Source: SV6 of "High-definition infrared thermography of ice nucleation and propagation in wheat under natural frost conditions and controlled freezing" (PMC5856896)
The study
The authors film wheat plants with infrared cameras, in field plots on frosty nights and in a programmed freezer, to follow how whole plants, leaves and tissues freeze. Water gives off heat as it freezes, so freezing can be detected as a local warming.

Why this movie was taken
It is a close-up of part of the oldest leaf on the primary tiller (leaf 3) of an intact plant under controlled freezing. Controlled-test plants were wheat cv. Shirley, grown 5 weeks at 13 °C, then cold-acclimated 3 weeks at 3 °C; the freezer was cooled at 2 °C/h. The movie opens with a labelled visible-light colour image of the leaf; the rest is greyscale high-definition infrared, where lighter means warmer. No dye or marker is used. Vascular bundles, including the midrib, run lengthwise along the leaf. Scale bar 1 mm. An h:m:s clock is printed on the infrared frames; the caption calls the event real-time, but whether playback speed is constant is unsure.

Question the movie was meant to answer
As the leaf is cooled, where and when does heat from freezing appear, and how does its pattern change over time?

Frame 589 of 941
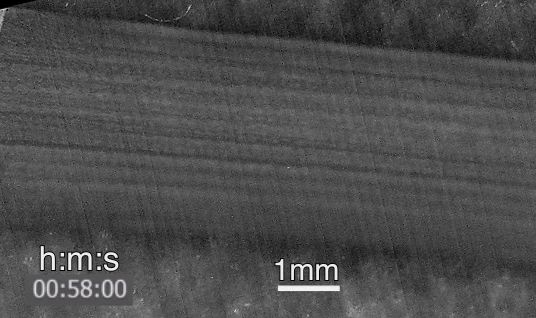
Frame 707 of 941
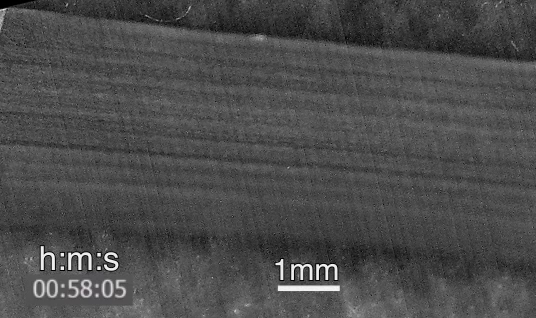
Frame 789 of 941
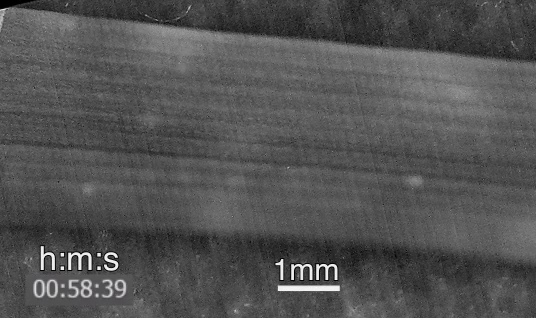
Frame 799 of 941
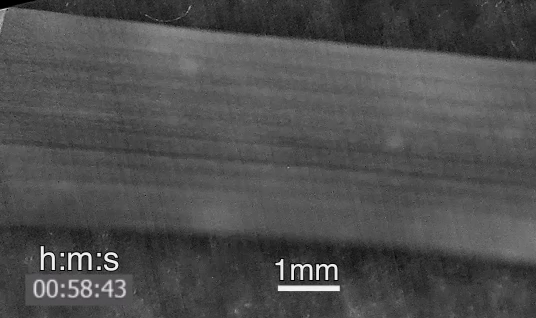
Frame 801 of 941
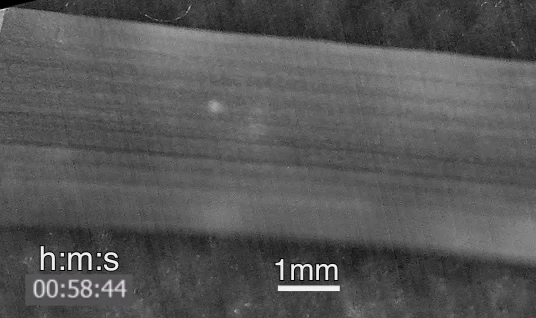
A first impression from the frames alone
One mid-blade site seems to freeze repeatedly for over a minute and a half, then seeds a lasting warm area. Seen: the notes place a weak flash (near frame 545) and a stronger one (frame 672) at the same point. On the contact sheets, the soft patch at frame 801, the spot at 847, warmth at 860 and the final spot at 941 all lie within a few tenths of a millimetre of it. Most other flash sites do not obviously repeat. Established: a given parcel of water releases its main latent heat only once unless it thaws or freezes in stages. Inference: this may be a stack of separately walled pockets at different depths, a wet junction or cross-vein fed by ice below, or tissue freezing stepwise (wall water first, cell contents later). The notes treat these flashes mostly as separate events; together they suggest a structural focus. Chance overlap is possible because flashes become very frequent.

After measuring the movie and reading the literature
One spot in a freezing leaf flashed twice
In one freezing wheat leaf, one of nine bright early flash sites gave off two bursts of heat five seconds apart, perhaps because two neighbouring or stacked pockets of water froze in turn; the later flashes said to repeat there lie elsewhere or are no more than chance.

As a cold wheat leaf freezes, ice first runs along the veins. Small spots of warmth then flash across the blade before the whole leaf warms. The authors call this firefly freezing and think each spot is one cell, probably epidermal, freezing at random. The claim here was that one mid-blade spot froze repeatedly for a minute and a half and then seeded a lasting warm area.

What cannot be shown comes first. The movie cannot resolve cells or depth, no other movie opened resolves single spots, and the repeat is not general. Of nine bright early sites away from the upper margin, only one flashes twice, and over the whole movie bright flashes repeat no more often than chance.

The one repeat is nevertheless well measured. Flashes at frames 545 and 669 are centred about 22 micrometres apart and separated by about five seconds, with the leaf image still to 0.1 pixel. Each begins abruptly, then spreads and fades. Warmth returns nearly to its earlier level between them, and their heat is similar. If bright flashes fell anywhere, 0.004 such pairs would be expected; if each is kept in its own lengthwise row, the chance is 0.023. Both figures are post hoc, because the site was picked for its repeat.

The rest of the claim fails. The patch at frame 801 is broad and about 60 micrometres off. The flashes at 847, 861 and 941 lie 0.15 to 0.5 mm away, and late flashes are not clearly commoner near the site. The warm bridge appears more than 20 seconds after the second flash, with a displaced centre, and joins warm tissue at both margins. That fits the general start of bulk freezing better than seeding from one point.

Established: water does not give off its latent heat twice without thawing. Inferred, at about 60%: two parcels at or beside this spot froze separately, either neighbouring cells or cells stacked in depth. Sections show several layers between two epidermes, so stacking is possible but untested. Chance overlap (28%) and two-step freezing of one cell (10%) remain open.

The source paper passages read do not mention repeats. The nearest known case is dwarf bamboo, where every vein-bounded tissue unit flashes twice within seconds, attributed to upper and lower mesophyll. What is left as new is one example in wheat, in a leaf type said to survive. Mapping flashes in the original full-rate recording would show whether doublets exceed chance.

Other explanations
1. Chance overlap of two independent random flashes, about 28%. For: no excess of repeats over the whole movie, only 1 of 9 bright sites repeats, row-constrained P 0.023, site chosen afterwards. Against: uniform expectation 0.004 pairs, in the sparse phase, among the three brightest. If chance, they are still two parcels, but the place is not special.
2. One water body freezing in stages (wall water first, contents later), about 10%. For: same place, second flash sharper and brighter, possible small residue between them. Against: similar heats, and no other bright site shows it. Not excluded.
3. Artefact (repeated frame, bad pixel, drift), about 1%. Against: different amplitude and width, spreading decay, static leaf.
4. For the warm bridge: merged heat from many flashes and the onset of stage 2, about 85% for that sub-claim.

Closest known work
PMC4292310 (opened; dwarf bamboo leaf blades) is nearest: each vein-bounded tissue unit always flashes (darkens) twice, the second within a few seconds or less, attributed to upper and lower mesophyll groups. Same: two freezing flashes at one place in a grass-family leaf, seconds apart, amid random flashes. Differs: cryomicroscopy of cut segments near -20 C, lethal, every unit doubles; here infrared of an intact wheat leaf, in a leaf type reported to survive, with 1 of 9 bright sites doubling. What is left as new is that single wheat example.
PMC5856896 (source, opened): random flashes, no repeats described in the passages read.
PMC6914373 (opened; potato): two whole-leaf events, the second diffuse and lethal; no single-spot repeat in the passages read.
PMC8137482 (word search only): no match for firefly, flash, individual cells or epiderm.
PMC13242972 (passages only): cites the source paper; no repeat flashes in those passages.

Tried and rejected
Loose-threshold repeat test: observed pairs at or below expectation, but about half of the weak real-time detections are noise (144 positive against 74 negative), so bright events were used; these gave no whole-movie excess either. Row-constrained test weakens the pair to P 0.023. Re-flash search at all ten bright real-time flashes: none outside the pair's own place. Other apparent repeats: (127,156) at frames 813 and 831, within about 1 px, in the dense phase where such pairs are expected; (38,148) flickers weakly with shifting centres. Stage 1 maps: crosswise warm patches elsewhere, none clear at the site. Visible image: hidden by lettering. SV5 and SV7: unresolvable; a check returned no output.

